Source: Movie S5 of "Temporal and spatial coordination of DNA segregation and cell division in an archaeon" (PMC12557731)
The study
The authors use live imaging, fixed-cell staining, genetics and simulations to ask how DNA organisation and cell division relate to each other in the heat- and acid-loving archaeon Sulfolobus acidocaldarius.

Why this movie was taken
It is one of three example movies (S3–S5) of live cells expressing CdvAΔE3B, an HA-tagged CdvA lacking the E3B domain that binds the ESCRT-III protein CdvB, from an arabinose-inducible plasmid. CdvA is a division-ring protein; it is not labelled here. The caption gives DNA in cyan (SYBR Safe in the paper's live imaging) and membrane in grey (CellMask Deep Red); in the first and last frames mainly blue signal is evident. Single small cropped panel, spinning disc microscopy at 75 °C under a Gelrite pad. The methods give 15 s between images for up to 2.5 h; the file has 600 frames but only about 300 distinct ones, so real time per file frame is unsure. No clock is printed; the white scale bar's length is not stated.

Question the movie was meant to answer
How do the DNA and the cells behave over time when this truncated CdvA is expressed?

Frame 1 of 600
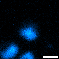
These are Sulfolobus acidocaldarius cells, archaea that divide without the FtsZ or actin rings used by most other cells. From other work, CdvA marks mid-cell and its E3B domain recruits the ESCRT-III protein CdvB. CdvB templates CdvB1 and CdvB2, and the proteasome then removes CdvB so that the remaining ESCRT-III polymers can constrict the membrane. Before division, the replicated circular chromosomes normally resolve into two compact nucleoids, one on each side of the ring. CdvAΔE3B should break the link from CdvA to CdvB, so the experiment asks whether DNA can still compact and separate when ring assembly is compromised. It may act by competing with the cell's own CdvA, but that is a guess here.

The central cell now holds its SYBR Safe-stained DNA as one broad mass, with a fainter haze on one side and no clear gap dividing it. That fits a genome not yet segregated, although two overlapping nucleoids could look the same. A neighbour's DNA is more elongated, with brighter grains too close to noise to call separate nucleoids, and a third cell is cut off by the crop. The membrane signal is not evident, so cell outlines and any furrow cannot be judged; one frame also cannot give cell-cycle stage.

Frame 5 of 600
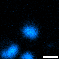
The central cell keeps its genome as one continuous mass, with no segregation into two nucleoids so far. Its SYBR Safe-stained DNA goes from broad to rounder and back to a slightly oblique oval, without a lasting gap or steady narrowing, so these changes look reversible. The chromosome is probably being jostled as a flexible polymer, and the cell may also be turning or shifting slightly under the gel; one optical slice cannot tell these apart. The interval is only a few file frames, probably about a minute at most, so an intact mass does not show that CdvAΔE3B has blocked segregation.

The elongated neighbour now has a dimmer lobe beside its main DNA mass, with a shallow dip between them over the last two frames. This could be the start of two DNA masses, uneven packing or an overlapping cell, and it needs to persist before it counts as separation.

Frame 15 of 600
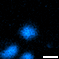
The central cell still holds its genome as one unsegregated mass, so nothing lasting has changed over what is probably one to three minutes. Its SYBR Safe-stained DNA stays compact and roughly round for most of the interval, then in the latest frame broadens sideways, with a dimmer shoulder and a shallow notch on one flank. The notch appears only at the end and is no larger than earlier fluctuations, so it is not yet a sign of two nucleoids. Chromosome motion or a slight turn of the cell could equally produce it.

In the elongated neighbour, the dip I noted between a main mass and a dimmer lobe has not persisted. Its DNA again reads as one continuous, elongated body, which weakens the idea that separation had begun and favours uneven packing or noise. Neither cell yet shows whether CdvAΔE3B affects segregation, because both may simply be at a stage before it.

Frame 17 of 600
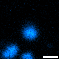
The central cell still has an unsegregated genome. The shoulder and notch I described at the last time point are gone within a frame or two, and its SYBR Safe-stained DNA is again one nearly round mass. A change that reverses this fast, in well under a minute, fits a loosely held chromosome being jostled or a cell turning under the gel, and argues against early separation of two nucleoids. A small dim spot inside the mass appears in the latest frame only and is probably noise.

The DNA mass also sits slightly farther from the elongated neighbour, while the cropped third cell's DNA stays in place, so the whole field has not simply drifted. The neighbour's DNA now looks shorter and broader, its far end drawn in from the crop edge, still without a lasting gap. Repacking or a tilt of that cell could each explain this. Nothing here yet tests the effect of CdvAΔE3B.

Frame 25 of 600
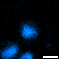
The central cell's genome is still one unsegregated mass, and for these two minutes it lies almost round. Its SYBR Safe-stained DNA loses the last of its sideways broadening within about 15 seconds. After that its long side exceeds its short side by no more than about 15%, and this weak elongation has no steady direction. Segregation toward two poles should hold one axis and progressively open a gap, and neither happens. A loosely packed chromosome shifting inside the cell, or the cell rolling under the gel, fits better. The dim extension in the latest frame needs to persist before it means anything.

The elongated neighbour keeps the same long axis throughout, so its genome may be more steadily positioned or that cell better held. Its far end again reaches toward the crop edge, so the shortening I noted last time was not lasting. No effect of CdvAΔE3B can be read yet.

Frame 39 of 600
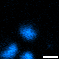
The central cell's genome remains one unsegregated mass, and the side extension I noted at the last time point is gone by the next view, so it was another transient. The SYBR Safe-stained DNA is round to broad at first, then lies as an oblique oval with much the same tilt over the last few views. My remark that it has no stable axis therefore needs softening, although no waist or gap forms along this axis. The chromosome may simply be resting in one arrangement for part of these probably two to four minutes, or the cell may have stopped rolling. A dim fringe persists around the bright core, possibly looser DNA, out-of-focus signal or dye bound to RNA.

The elongated neighbour keeps its long axis. Its DNA ends slightly slimmer and bent, heavier toward the central cell, but still continuous. That favours repacking or tilt over segregation, and CdvAΔE3B's effect remains untested.

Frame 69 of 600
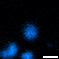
The central cell still has its genome in one unsegregated mass after seven and a half minutes more. The oblique oval I described last time persists for most of this interval, about a quarter to a third longer than wide, while its long axis swings by some 20 degrees. Over the last two minutes the SYBR Safe-stained DNA rounds up and becomes slightly smaller, with no waist or gap along any axis. The chromosome thus held one arrangement for several minutes and then let it go, which fits a mobile, loosely held genome better than poles being set up.

The mass also ends about a tenth dimmer, while the neighbours lose only a few per cent. Slow dye loss explains part of this. The rest suggests that part of the chromosome left the optical slice, since true compaction should concentrate the dye and brighten it.

The elongated neighbour's DNA shortens and broadens, then ends long and bent again, still continuous. Its bend thus comes and goes, consistent with repacking or tilt. Neither genome has entered visible segregation, so CdvAΔE3B's effect remains untested.

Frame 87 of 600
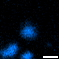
The central cell still keeps its genome in one unsegregated mass, about 22 minutes into the movie, and it now stays nearly round throughout. Its SYBR Safe-stained DNA never becomes more than about a tenth longer than wide over these four and a half minutes, with no waist or gap along any axis. The dimming I noted last time does not reverse. The central mass remains fainter than the elongated neighbour's DNA, which it matched at the start. Part of the chromosome probably still lies outside the optical slice, or its dye is being lost faster. The dim pits inside the mass vanish by the next view, so they show no lasting structure.

A faint haze lies on the side away from the other cells. The dense chromosome may sit off-centre in its cell, with looser DNA or dye-bound RNA filling the rest, but out-of-focus signal would look similar.

The elongated neighbour's DNA stays continuous along nearly the same axis. Neither cell has yet attempted visible segregation, so CdvAΔE3B's effect cannot be judged.

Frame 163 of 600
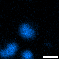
The central cell's genome is still undivided, about 41 minutes in, but it now lies along one oblique axis for longer than before. Its SYBR Safe-stained DNA stays roundish for the first six minutes or so, then becomes an oblique oval, a quarter to nearly a half longer than wide. It keeps almost the same tilt for the remaining twelve minutes. The mass first spreads into more of the cell, the opposite of the compaction that precedes segregation, and then partly draws in. The chromosome has probably stretched out in the space available, although a roll that lays a flattened mass in the optical slice would look alike. One flank is at times dented, giving a kidney shape, but no gap ever crosses the mass.

All the DNA in view dims a little, so slow dye loss is at work and does not mean that this genome has loosened.

The elongated neighbour's dimmer outer lobe recurs. Because it is seen in the same place each time, pure noise is unlikely, but it never parts from the main mass, so an uneven single nucleoid still fits. CdvAΔE3B's effect remains unresolved.

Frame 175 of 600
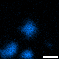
The central cell's genome is still undivided, but the oblique axis it had held for many minutes is now lost. Its SYBR Safe-stained DNA stays an oblique oval through most of this interval, probably two to three minutes in all. Over the last two views it rounds up, then becomes a bright centre with ragged, dim edges, shifted slightly away from the elongated neighbour. The flank notch deepens briefly early on, then fills in, so it was not the start of a gap.

Two nucleoids moving apart would be expected to lengthen that axis, not lose it. The chromosome has probably shifted, or the cell has rolled or lifted in the optical slice; the soft edges could equally be loose DNA or defocus. Because the other cells' DNA stays roughly in place, drift of the whole field is unlikely.

The elongated neighbour's outer lobe merges with the main mass, then dims again without separating, still consistent with one unevenly packed nucleoid. CdvAΔE3B's effect remains unresolved.

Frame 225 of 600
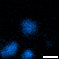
The central cell's genome is still undivided, about 56 minutes in, and its main change is a shift away from both other cells. Its SYBR Safe-stained DNA returns to an oval whose axis swings back and forth, briefly concentrates on one flank, and ends broad and dimmer, with no bright core. The third cell hardly dims in the same time, so simple bleaching is a poor explanation. The chromosome has probably loosened, or part of it has left the optical slice.

As the mass moves, the haze that had lain mainly on the side away from the other cells becomes even around it. If the whole cell had slid, the haze should have travelled with the DNA. The chromosome has therefore more likely moved within its cell, into the space the haze had marked. The lopsidedness is not two nucleoids parting, since it is gone by the next view.

The elongated neighbour's DNA remains one continuous body. The faint patch beyond the third cell, there since the first frame, is probably real: an out-of-focus cell, a DNA-poor cell or debris. Without the membrane signal, it cannot be linked to faulty division or CdvAΔE3B.

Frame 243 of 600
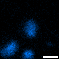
The central cell's genome remains one undivided mass, but it reorients strongly within four and a half minutes. The long axis of its SYBR Safe-stained DNA swings by about 40 degrees until it points roughly toward the third cell. The mass becomes up to half again as long as it is wide, the most elongated it has been so far. The flank facing the elongated neighbour is briefly hollowed, giving a kidney shape, then fills in, and no gap crosses the mass. The even spread I read as probable relaxation did not last.

The mass ends narrower, and shifted back toward the third cell. Because the other cells' DNA barely moves, either the chromosome has moved and turned inside its cell, or the cell has rolled or slid; without the membrane signal these cannot be fully separated. Elongation alone resembles an early step toward two nucleoids, but it is already easing, and nothing has pinched between the ends.

The elongated neighbour's DNA stays continuous along its usual axis. CdvAΔE3B's effect remains unresolved.

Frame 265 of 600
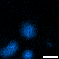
The central cell's genome stays undivided, about 66 minutes into the movie, and its elongation toward the third cell fades over five and a half minutes without turning into separation. The SYBR Safe-stained DNA keeps roughly the same axis but becomes broader, ending only about a fifth longer than wide, with a dim fringe. The small dark pits inside change from view to view, so they are probably noise rather than chromosome structure.

The mass also moves toward the elongated neighbour by about a tenth of its own width, while the other cells' DNA holds its place. The haze is again stronger on the side away from the other cells, as it was before the mass moved there. This suggests once more that the chromosome shifts within a cell that itself stays put.

Sulfolobus acidocaldarius doubles in about four hours and spends an extensive part of its cycle in G2, before a brief segregation and division stage (PMC13584746). A single mass for this long therefore fits an ordinary G2 cell as well as a CdvAΔE3B-induced delay. The elongated neighbour's nucleoid remains continuous.

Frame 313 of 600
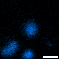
The central cell's genome is still one undivided mass, about 78 minutes into the movie, but over these twelve minutes it draws in and rounds up. Its SYBR Safe-stained DNA tapers, lengthens once more toward the third cell, then shrinks in cross-section by about a sixth and ends nearly round. It also brightens from about 85% of the elongated neighbour's DNA to equal it, and less of its signal lies in the surrounding fringe. Neighbouring DNA does not shrink in the same way, so a general loss of signal cannot explain it.

Concentrated dye in a smaller area is what modest condensation of the chromosome would give. A better-centred focus, or an oval mass turned end-on, could add to it. Condensation before division normally yields two nucleoids, whereas here the mass stays single, without a waist.

Nucleoids that parted would normally stay apart as division follows, so an ordinary completed segregation is unlikely to have been missed between views. The neighbour's nucleoid remains continuous.

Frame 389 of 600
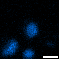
The central cell's genome is still one undivided mass, about 97 minutes in, and it keeps the smaller, rounder form it took up by the last time point. Its SYBR Safe-stained DNA rarely becomes more than about a tenth longer than wide over these nineteen minutes, and no waist or gap crosses it. Its cross-section hardly changes, and it stays as bright as the elongated neighbour's DNA. The tightening has thus lasted, which makes a brief roll or focus change a poorer explanation than it was. The mass still wanders back and forth, so it remains mobile even though its shape has become steadier.

The third cell's DNA and the neighbour's dim only by a few per cent, so dye loss is now slow. The neighbour's DNA becomes slightly shorter and stays continuous.

A chromosome that condenses a little but does not split is compatible with a CdvAΔE3B-induced block after DNA has become mobile, but a long G2 would also leave one mass.

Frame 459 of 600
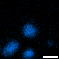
The central cell's genome is still one undivided mass, about 115 minutes in, and it stays small and nearly round. Its SYBR Safe-stained DNA rarely becomes more than about a tenth longer than wide, and no waist or gap forms. It is now slightly brighter than the elongated neighbour's DNA, so the tightening holds. The mass also moves nearer that neighbour by about a seventh of its own width, while the other cells' DNA barely moves. A chromosome shifting inside its cell, or a cell sliding under the gel, would each do this. The haze on the side away from the other cells remains, as expected if the DNA sits off-centre, but it is fainter than before.

The third cell's DNA stays compact and keeps its brightness.

The elongated neighbour's outer end fades and fills out again from view to view without detaching, which supports one unevenly packed nucleoid. With no segregation attempt in either cell, a CdvAΔE3B-induced delay still cannot be told from a long G2.

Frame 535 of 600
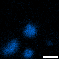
The central cell's genome is still one undivided mass, about 134 minutes into the movie, and it remains small and nearly round. Its SYBR Safe-stained DNA shows a brighter region that moves about inside the mass, and at times a blunt wedge shape, but each arrangement is gone within minutes and none opens a gap. It does not dim: it keeps its brightness and ends about a tenth brighter than the elongated neighbour's DNA, which fades slightly.

The third cell's DNA does dim by about a tenth around the middle of the interval, and on its own. A focus change or a shift of that chromosome is likelier than dye loss shared by all cells. The elongated neighbour's outer end fades again without detaching, consistent with one unevenly packed nucleoid.

Besides a CdvAΔE3B delay or long G2, light, dye or confinement stress could have stalled these cells. Passive chromosome jostling would not show that they are still cycling.

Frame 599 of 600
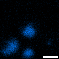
The central cell reaches the end of the movie, about 150 minutes in, with its genome still one undivided mass. Its SYBR Safe-stained DNA elongates once for a minute or two, then ends round and as small as it has been, with no lasting axis or gap. Its fringe has faded further. The third cell's DNA brightens briefly and then dims again, so focus or chromosome movement affects it. The elongated neighbour's nucleoid stays continuous, and a bright grain at its outer end is too close to noise to call separate DNA.

In other work on this species, DNA passes from a membrane-associated state to a mobile phase, then compacts into two nucleoids (PMC13584746). That last step needs a CdvB-containing division ring (PMC12909875). If CdvAΔE3B prevents CdvB recruitment, a genome left mobile and single is what one would expect. The central cell agrees with that model. It cannot prove it, because ring, membrane and cycle stage are not visible, and a long G2 or imaging stress could look the same. The neighbours' DNA is single but hardly mobile.

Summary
In *Sulfolobus acidocaldarius*, CdvA normally recruits CdvB to mid-cell, starting an ESCRT-III ring. Other work describes DNA passing from a membrane-associated state to a mobile phase and then compacting into two nucleoids (PMC13584746), a step that needs the CdvB-containing ring (PMC12909875). CdvAΔE3B lacks the CdvB-binding domain, so it should weaken this link.

No genome visibly segregates over about 150 minutes (600 distinct frames at 15 s). In roughly the first 70 minutes the central cell's SYBR Safe-stained DNA is broad and changeable. It holds an oblique oval for about 14 minutes before losing it at frame 175 (44 minutes), moves away from the other cells by frame 225, and stretches along a new axis around frame 240 (60 minutes). Between frames 265 and 313 it draws in and rounds up, and it stays so. By frame 599 its cross-section is about a quarter smaller than at frame 1, while the elongated neighbour's is less than a tenth smaller. The neighbour keeps one long DNA mass, and the third cell one mass.

Both the central cell and the elongated neighbour lose about 45% of their signal, so gradual dye loss is real. The neighbours also shift slowly together, so some field drift underlies the central cell's own movements.

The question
The movie answers the question partly. Each genome stays undivided, with no gap and no two nucleoids moving apart, in every part of the movie (frames 1, 175, 240, 313 and 599 for the central cell). The same search finds the split readily in the study's wild-type movies, where two DNA masses stay apart for about twelve minutes or more and the membrane furrows between them. A normal segregation would therefore have been seen. The central cell's restless single mass matches the mobile-phase arrest that the authors describe for the companion CdvAΔE3B movies. It does not show that CdvAΔE3B is the cause, because an untagged or empty-vector control at the same cycle stage is missing, ring and stage are unseen, and a long G2 or imaging stress fits too. The cells' own behaviour is hardly answered: without visible membrane, furrowing cannot be assessed, although no DNA mass is parted into daughters.

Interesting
First, the central cell's DNA wanders several times more than the neighbours' DNA. When it moves away from the other cells (frames 163 to 225), the haze on that side evens out, and it returns when the DNA comes back. That favours movement of the chromosome inside its cell. In a companion CdvAΔE3B movie with visible membrane, the DNA likewise shifts while the cell outline stays still. I am fairly sure of the movement, less sure that none of it is rolling. Imaging membrane and a tagged locus in three dimensions, in live and poisoned cells, would separate rolling from active or passive motion.

Second, the central DNA tightens without splitting. Its gain in brightness relative to the neighbour, as its area falls, suggests modest condensation, which would mean that some compaction can occur without segregation. A focus change or an oval turned end-on could contribute, so my confidence is moderate. Z-stacks over time, with and without the ring, would test it.

Third, the neighbour's DNA is elongated and hardly mobile, with a dimmer outer lobe that never detaches. It could be uneven packing, incomplete segregation, membrane-held DNA or two overlapping cells, and my confidence in any one is low. A faint patch beyond the third cell also persists throughout and fades along with the cells, so it is probably a stained object: a DNA-poor cell, an out-of-focus cell or debris. Membrane imaging, origin and terminus labels, and counts of DNA-less cells against empty-vector controls would decide.

